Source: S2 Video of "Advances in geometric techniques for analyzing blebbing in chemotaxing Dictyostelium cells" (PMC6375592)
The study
The authors film starved Dictyostelium discoideum cells moving under a slab of agarose towards a source of cAMP, and build image analysis tools that trace the cell outline and measure area, bleb area and edge curvature. A bleb is a blister-like protrusion in which the membrane detaches from the actin cortex.

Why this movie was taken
It supplies the cell used to illustrate the image processing steps, and belongs to the assay for following blebs after they start. Wild-type (Ax2) cells express LifeAct-GFP, which labels F-actin, including the cortex; it is shown in grey, brighter where there is more signal. The gel is 0.7% agarose without RITC-dextran, so the membrane is not shown separately. Single panel, spinning disc confocal, one frame every 0.8 s, with a printed clock from 0.00 to 29.60 sec. Scale bar 10 µm. Several cells are in view; the caption does not say which one was analysed, nor clearly where the cAMP source lies in the frame.

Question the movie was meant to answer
How do the cell edge and the F-actin signal change over time as a cell moves under agarose, and can any blebs be followed from the GFP channel alone?

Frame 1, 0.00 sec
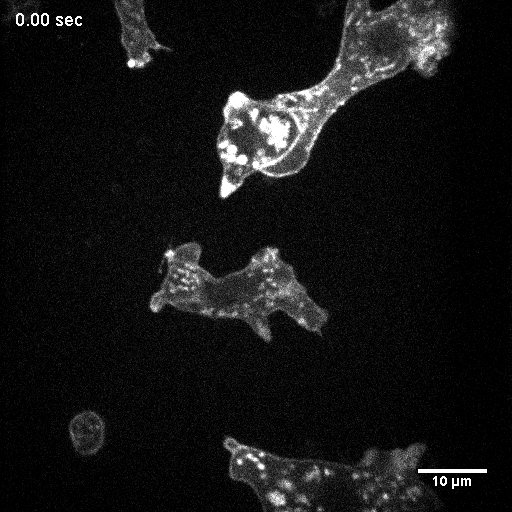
Starved Dictyostelium cells crawl towards cAMP by pushing out actin-driven pseudopods and, especially when squeezed under agarose, by blebbing. In a bleb, myosin II contraction raises internal pressure, the membrane tears off the cortex and cytosol inflates it within about a second. The old cortex stays behind as an F-actin scar that disassembles while a new cortex forms under the bare membrane. LifeAct-GFP reports only F-actin here, so a fresh bleb should appear as a dim, cytosol-filled bulge beyond a bright arc, its own rim at first faint. The movie tests whether that sequence can be read without a membrane marker.

The cells are already polarised or irregular, with thin cortical rims, F-actin-rich tips and internal puncta; one small cell is rounded. The central cell carries several projections, a cluster of puncta near one end, possibly ventral actin foci, and beside it a smooth, dim lobe that could be a bleb. In the brightest structure, a strong arc separates a punctate, rounded body from a dim, rimmed bulge. This resembles a scar with a bleb already rebuilding cortex, but the arc could equally be the contact between a bright cell and a dimmer, elongated neighbour. One frame cannot decide, nor show direction of travel.

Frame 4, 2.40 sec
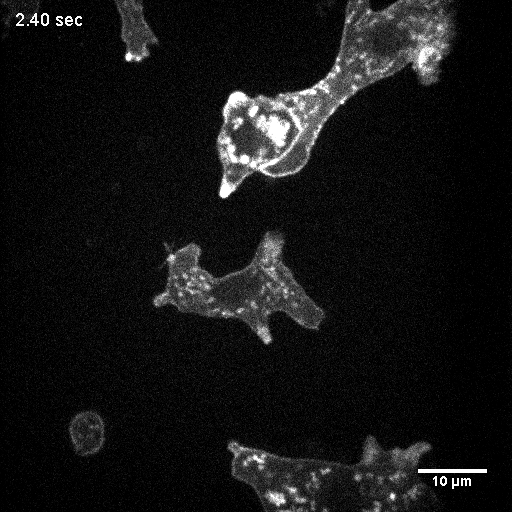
The central cell is extending a new protrusion that looks actin-driven rather than blebbed. Its upper projection, on the side facing the bright cell, lengthens by about 2.3 µm in 2.4 s and stays filled with LifeAct-GFP. Its leading 1–2 µm is dimmer than its core, but the signal grades smoothly forward, with no stranded arc. Arp2/3-driven branched polymerisation is the probable cause, although the dim margin leaves room for some pressure-driven inflow, and the edge moves at nearly 1 µm/s. F-actin also concentrates in the tip of the lower projection, while the opposite, puncta-rich end draws in by about 0.5–1 µm. The cell is therefore trying several fronts while probably contracting elsewhere.

Other cells are doing the same. The large lower cell raises an F-actin-filled projection by about 2 µm, and the bright cell's neighbour pushes an F-actin-dense pseudopod from its side by about 1 µm. The upper-left cell's bright tip retracts as its thin side process disappears, as a rear would.

The bright arc neither fades nor shifts, and its bulge does not expand. That weakens the fresh-bleb reading and favours a cell–cell contact, though a slow scar remains possible. The central cell's smooth lobe barely changes either, so no bleb initiation is evident here.

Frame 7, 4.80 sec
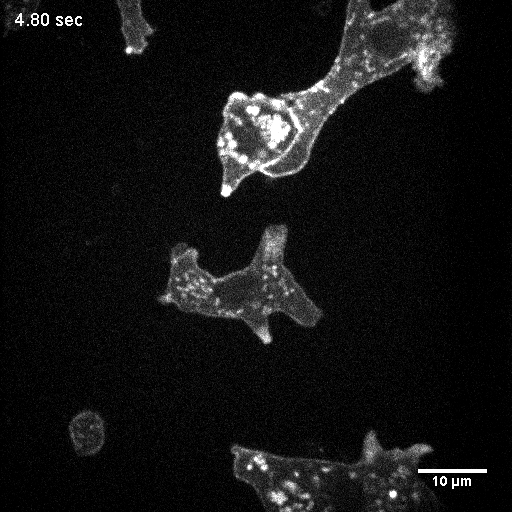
The central cell has probably just blebbed at its puncta-rich end, giving the movie's first convincing candidate. By 4.80 s a dim dome about 2–3 µm wide sits beyond a brighter F-actin line that continues the lobe's former edge; at 4.00 s that line was still the outer boundary. Appearance within one 0.8 s interval, with cortex apparently left behind, fits membrane detachment and pressure-driven filling better than polymerisation, though a thin lamella or a fold entering the focal plane is possible. Scar fading and a strengthening outer rim would confirm it. Fine filaments beside this lobe disappear and its neighbouring side tip draws in about 1 µm, so local contraction may have supplied the pressure.

At the other end, the F-actin-filled pseudopod advances only about 1 µm and broadens, slower than before, so the cell is probably using both modes at once. The bright cell's arc persists unmoved, further favouring a cell–cell contact.

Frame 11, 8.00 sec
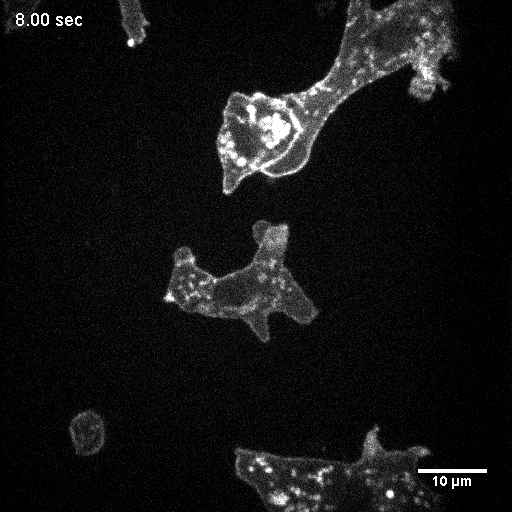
The central cell blebs again, this time from the flank of its F-actin-filled pseudopod. A faint bulge at 6.40 s becomes a dim, round dome about 2.5 µm across by 7.20 s, then barely grows, while its thin rim becomes clearer by 8.00 s. Fast filling followed by a halt fits membrane detachment and pressure-driven inflow, with cortex then assembling beneath the bare membrane. The pseudopod itself has almost stopped advancing. Blebs on the flanks of pseudopods are common in these cells, where the edge is concave (PMC5532237).

The earlier dome at the puncta-rich end now looks more securely like a bleb: it rounds up and gains a continuous rim. The F-actin line at its base thickens and brightens over 3 s, so this scar is gathering F-actin rather than disassembling. The lobe below narrows and the neighbouring side tip draws in, gathering F-actin, probably through myosin II contraction that helps maintain pressure.

The lower projection loses its tip F-actin with little retraction, suggesting that polymerisation there has ceased. The bright cell's pointed tip dims and begins to draw in, while its contact-like arc remains unchanged. Its neighbour's pseudopod advances a further 1.3 µm at a steady pace, unlike the blebs.

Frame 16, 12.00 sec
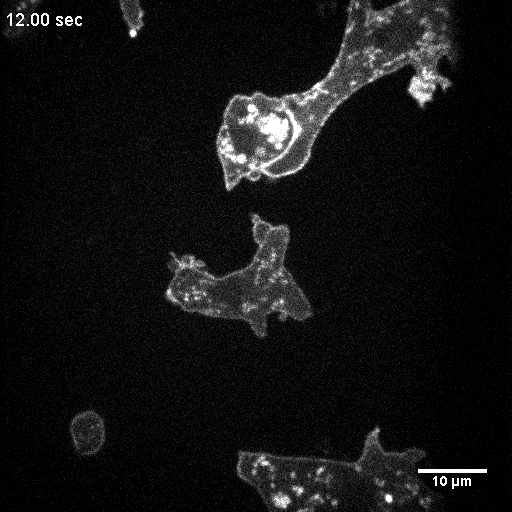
The central cell is taking its first bleb back rather than building on it. Its dome at the puncta-rich end shrinks but stays round and rimmed until 11.20 s, while F-actin gathers at its base. Beside that base a small, dim, rimmed bump appears by 9.60–10.40 s and a thin spike after it, so new protrusions form there before the dome goes. By 12.00 s the dome has crumpled into the same F-actin-rich cluster. The new cortex was probably contracted by myosin II, wrinkling excess membrane. The base line still bounds the cell body, so scar disassembly was never clearly seen here.

The flank bleb survives. Its rim strengthens, reaching full brightness about 2 s after inflation, and from 9.60 s a small round nub about 1 µm long grows from its top and gains its own rim, probably a secondary bleb. The line at its base also persists, about 5 s after inflation. The adjoining pseudopod loses nearly half its F-actin signal but barely shortens, so polymerisation there has probably wound down, while the lower projections draw in by up to 1 µm.

In the bright cell, a small rimmed bud appears near the contact by 11.20 s, possibly another bleb. Its neighbour's pseudopod advances about 1 µm more, slows, and becomes densely F-actin-filled and pointed.

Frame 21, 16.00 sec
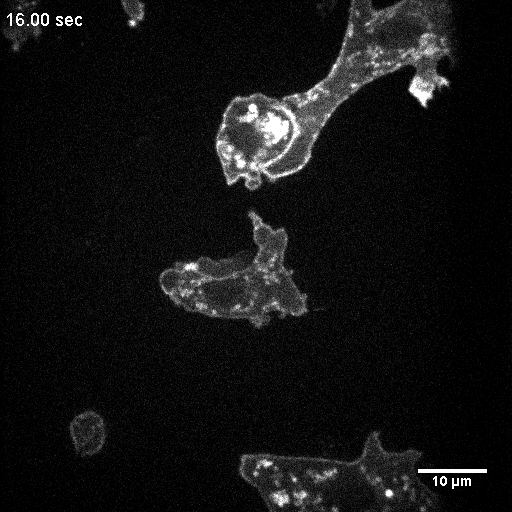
The central cell has shifted to repeated blebbing at its puncta-rich end, which may be becoming its front. A dim dome about 3 µm wide appears beyond the end's old edge by 13.60 s, then stops growing as its rim strengthens, again suggesting rapid inflation followed by cortex assembly. By 15.20 s a larger bleb opens along the concave edge beside the crumpled first bleb, and by 16.00 s it reaches the pseudopod, about 8 µm along. Detachment thus appears to spread sideways like a tear. The old cortex remains as a sharp F-actin line beneath a new rim that is still faint near the pseudopod. In other work on these cells, blebs favour concave edges, where membrane tension pulls outward (PMC5532237).

The flank bleb's nub extends by a further bead into a thin, F-actin-rich spike. The lower projection crumples and retracts about 1.3 µm, and the adjacent tip draws in, leaving a faint thread. Contraction there probably helps supply the pressure.

The bright cell blebs upon its bud. A dim bulge appears beyond the bud's outer rim by 14.40 s and is itself rimmed by 15.20 s, while the bud's old rim stays between the two as a scar would. This makes the bleb reading there stronger. The cell's pointed tip keeps drawing in.

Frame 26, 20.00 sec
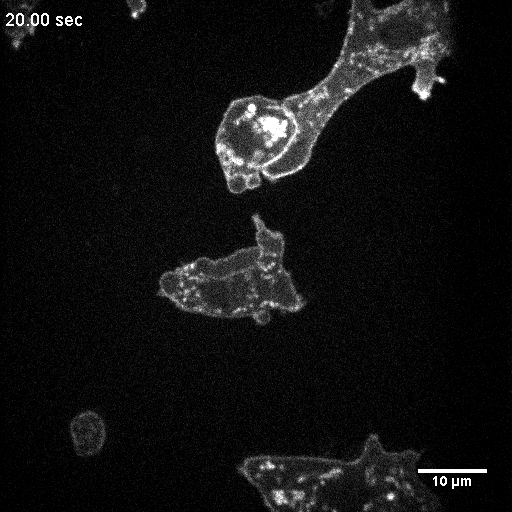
The central cell is now stabilising its large bleb by building a cortex under the new membrane. The outer rim, faint at 16.00 s, is continuous and near full strength by 16.80–17.60 s, while the bleb hardly expands further. LifeAct-GFP thus marks the rim within about 1–2 s of detachment. The old cortex beneath it has lost nearly half its contrast by 20.00 s, the first clear sign of scar disassembly, though it is still continuous. The bleb's advance has been kept so far, unlike the crumpled first bleb.

The bright cell blebs from the concave gap between its pointed corner and its earlier bud: a faint halo at 18.40 s is a rimmed dome by 19.20 s, nearly 3 µm wide. It refills about 1 µm of the ground that the corner had lost, and its position again fits detachment at a concave edge. Meanwhile its neighbour's F-actin-filled pseudopod narrows and retracts about 1 µm.

The central cell's crumpled lower projection rounds into a small rimmed sphere, perhaps a bleb inflated by residual pressure, so blebbing may not be confined to the presumed front. The adjacent tip gathers F-actin as it shortens.

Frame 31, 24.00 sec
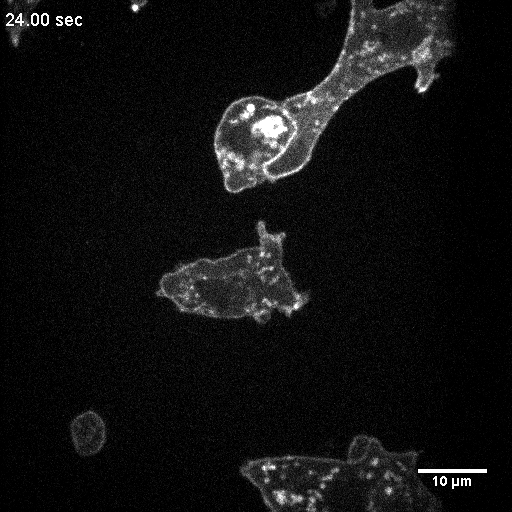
The central cell is dismantling the old cortex inside its large bleb, but has not finished. By 24.00 s, about 8 s after detachment, the F-actin scar has lost more than half of its original contrast and is broken into patches along about half its length. The outer rim keeps its strength, so bleaching alone cannot explain the loss. Cofilin-type severing and depolymerisation probably recycle this actin; scars in other Dictyostelium cells dissipate over tens of seconds (PMC7007555). The bleb barely enlarges but is opening into the cell body. The line at the base of the rounded end fades too.

Elsewhere this cell draws in: the flank bleb's thin spike shortens by about 1 µm and the small lower sphere shrinks. The adjacent tip gathers F-actin, consistent with contraction, and from 23.20 s begins to push out a small, dim lobe.

The bright cell's two buds lose the F-actin walls at their bases and between them, merging into one lobe.

The large lower cell probably starts a bleb: a dome about 3 µm wide appears at 20.80 s in the concave corner beside its projection, then nearly stops growing. The projection's former edge remains inside as a scar-like line, supporting the concave-edge idea. A smaller rimmed bump also forms at this cell's far corner.

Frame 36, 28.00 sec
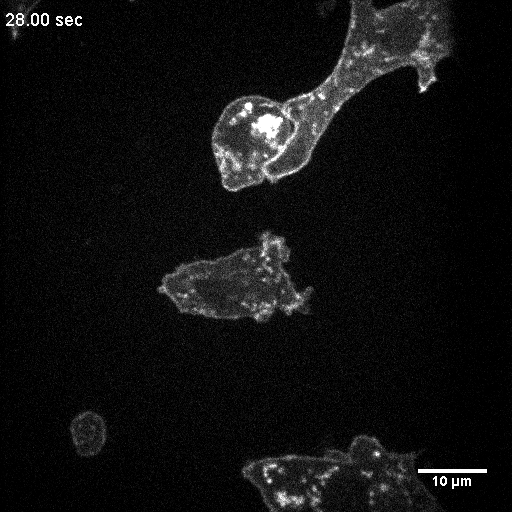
The large lower cell now blebs from beside its own bleb, repeating the sideways spread seen in the central cell. From 26.40 s a low, dim bulge lies in the concave corner left by the first dome, over a persisting F-actin line. Probably the earlier bleb creates a new concavity where membrane tension favours detachment. The first dome loses its scar abruptly at 24.80 s, about 4 s after inflation, and opens into the cell body. That is faster than in the central cell, where broken pieces of scar remain at 28.00 s, some 12 s after detachment.

The central cell keeps its large bleb's area under a smooth rim. Its puncta-rich end does not advance, while its pseudopod and the spike on it withdraw about 1.5 µm and gather F-actin, as contractile retraction would. A rimmed bud about 1–1.5 µm wide nevertheless appears on the pseudopod's other flank, dim at 25.60 s and clear by 26.40 s. At the cell's opposite end the F-actin-rich tip extends a thin lobe about 1–2 µm long, and a second dim bulge appears beside it at 27.20–28.00 s. Pressure therefore probably still escapes at several places. The small lower sphere collapses into an F-actin-rich patch.

The bright cell's merged lobe holds a smooth rim, and its contact-like arc persists.

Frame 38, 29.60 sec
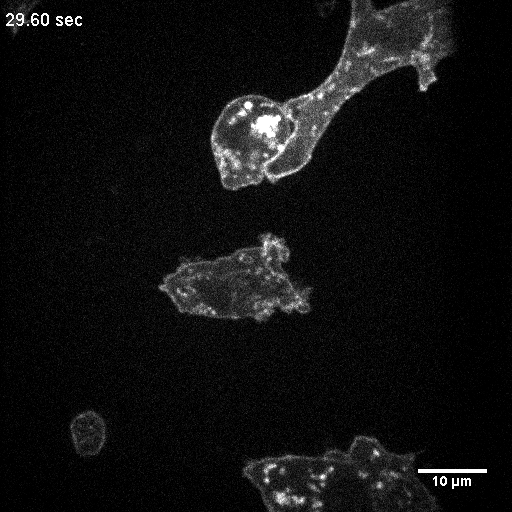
The cells are now remodelling cortex over recent blebs rather than starting large new ones. The large lower cell's first dome loses its round outline and becomes flatter-topped and angular, while its rim persists. Myosin II tension in the new cortex probably reshapes it once inflation has ended. The smaller bulge beside it gains a rim but barely grows, so the sideways spread has stalled for now.

The central cell keeps its large bleb's area, but small, faint bumps roughen the rim near the puncta-rich end. These could be wrinkled cortex, local polymerisation or very small blebs. The pseudopod's flank bud keeps its rim without expanding. At the opposite tip the dim bulge gains an F-actin rim by 28.80 s, the dim-then-rimmed sequence of a small bleb, while the thin lobe beside it broadens. Blebbing is thus not confined to one end of this cell. The bright cell's contact-like arc stays in place, favouring a cell–cell boundary to the end.

LifeAct-GFP therefore allows larger blebs to be followed through scar, rim formation and scar loss. Onset and very small bumps remain ambiguous without a membrane marker.

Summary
Starved *Dictyostelium* cells under agarose extend protrusions by actin polymerisation and by blebbing, in which pressure lifts membrane off the cortex. The central cell first pushed out an F-actin-filled pseudopod (2.40–4.80 s), then put out dim domes at its puncta-rich end (4.80 s) and on the pseudopod's flank (6.40–7.20 s). The first dome shrank and had crumpled by 12.00 s. A larger bleb opened along the concave edge from 15.20 s and spread about 8 µm by 16.00 s. Its new rim was near full strength by 16.80–17.60 s; the old cortex had lost more than half its contrast by 24.00 s, and broken pieces remained at 29.60 s. The bleb's area was kept while the pseudopod and lower projections retracted, probably through myosin II contraction, and the whole cell's outline shrank by about a tenth. The puncta-rich end did not advance overall, and small blebs also formed on the pseudopod and at the opposite tip, so calling this end the front remains a guess. The bright cell (from 11.20 s) and the large lower cell (from 20.80 s) blebbed later, while the small round cell showed no bleb. The bright cell's neighbour made a slower pseudopod, advancing about 5 µm by 13 s before retracting.

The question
Partly. LifeAct-GFP follows larger blebs well. The cell edge jumps outward within one or two frames, the old cortex stays as an F-actin line, a new rim brightens over about 1–2 s, and the scar fades more slowly. The central cell's large bleb shows this best (15.20, 16.00, 16.80 and 24.00 s): its scar halved in about 5 s but was still in pieces after 13 s. The lower cell's dome lost its scar in about 4 s (20.80–24.80 s). In other work scars dissipate over tens of seconds (PMC7007555). Pseudopods differ by staying F-actin-filled as they extend, although the central pseudopod's leading margin was dimmer than its core at 2.40 s. Onset is less certain, because a new bleb's membrane is nearly invisible at first. Small bumps at 29.60 s could be blebs, wrinkles or local polymerisation. The movie does not relate blebbing to the cAMP direction.

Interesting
1. New blebs opened beside or upon earlier ones in the central cell (15.20–16.00 s), the bright cell (14.40 and 18.40 s) and the lower cell (26.40 s), often in a concave notch. A bleb's shoulder may create a concavity where tension favours further detachment, as curvature models of these cells propose (PMC5532237). The bright cell's second bleb instead rose from the convex rim of its bud, so curvature cannot be the whole cause. Confidence is moderate, from three cells. Test: measure curvature before each bleb across many cells, and alter membrane–cortex linkage.

2. The central pseudopod lost about half its F-actin signal after its flank blebbed (8.00–12.00 s), then regained part of it as it retracted (24.00–29.60 s). Blebbing might relieve pressure or compete for actin, or polymerisation may simply have ended. Confidence is low. Test: image a membrane marker with an Arp2/3 or SCAR reporter, and compare myosin II-null cells.

3. The bright cell changed from pointed to almost round while its neighbour's end stayed cupped against it. Its tip first drew in by about 2 µm, then blebs filled out that side. Contact might relax its protrusions, or it might be contracting or being partly engulfed. I am fairly sure of the rounding but unsure of the cause, and even the two-cell reading is an inference. Test: mix differently labelled cells, collect z-stacks, and compare adhesion mutants.

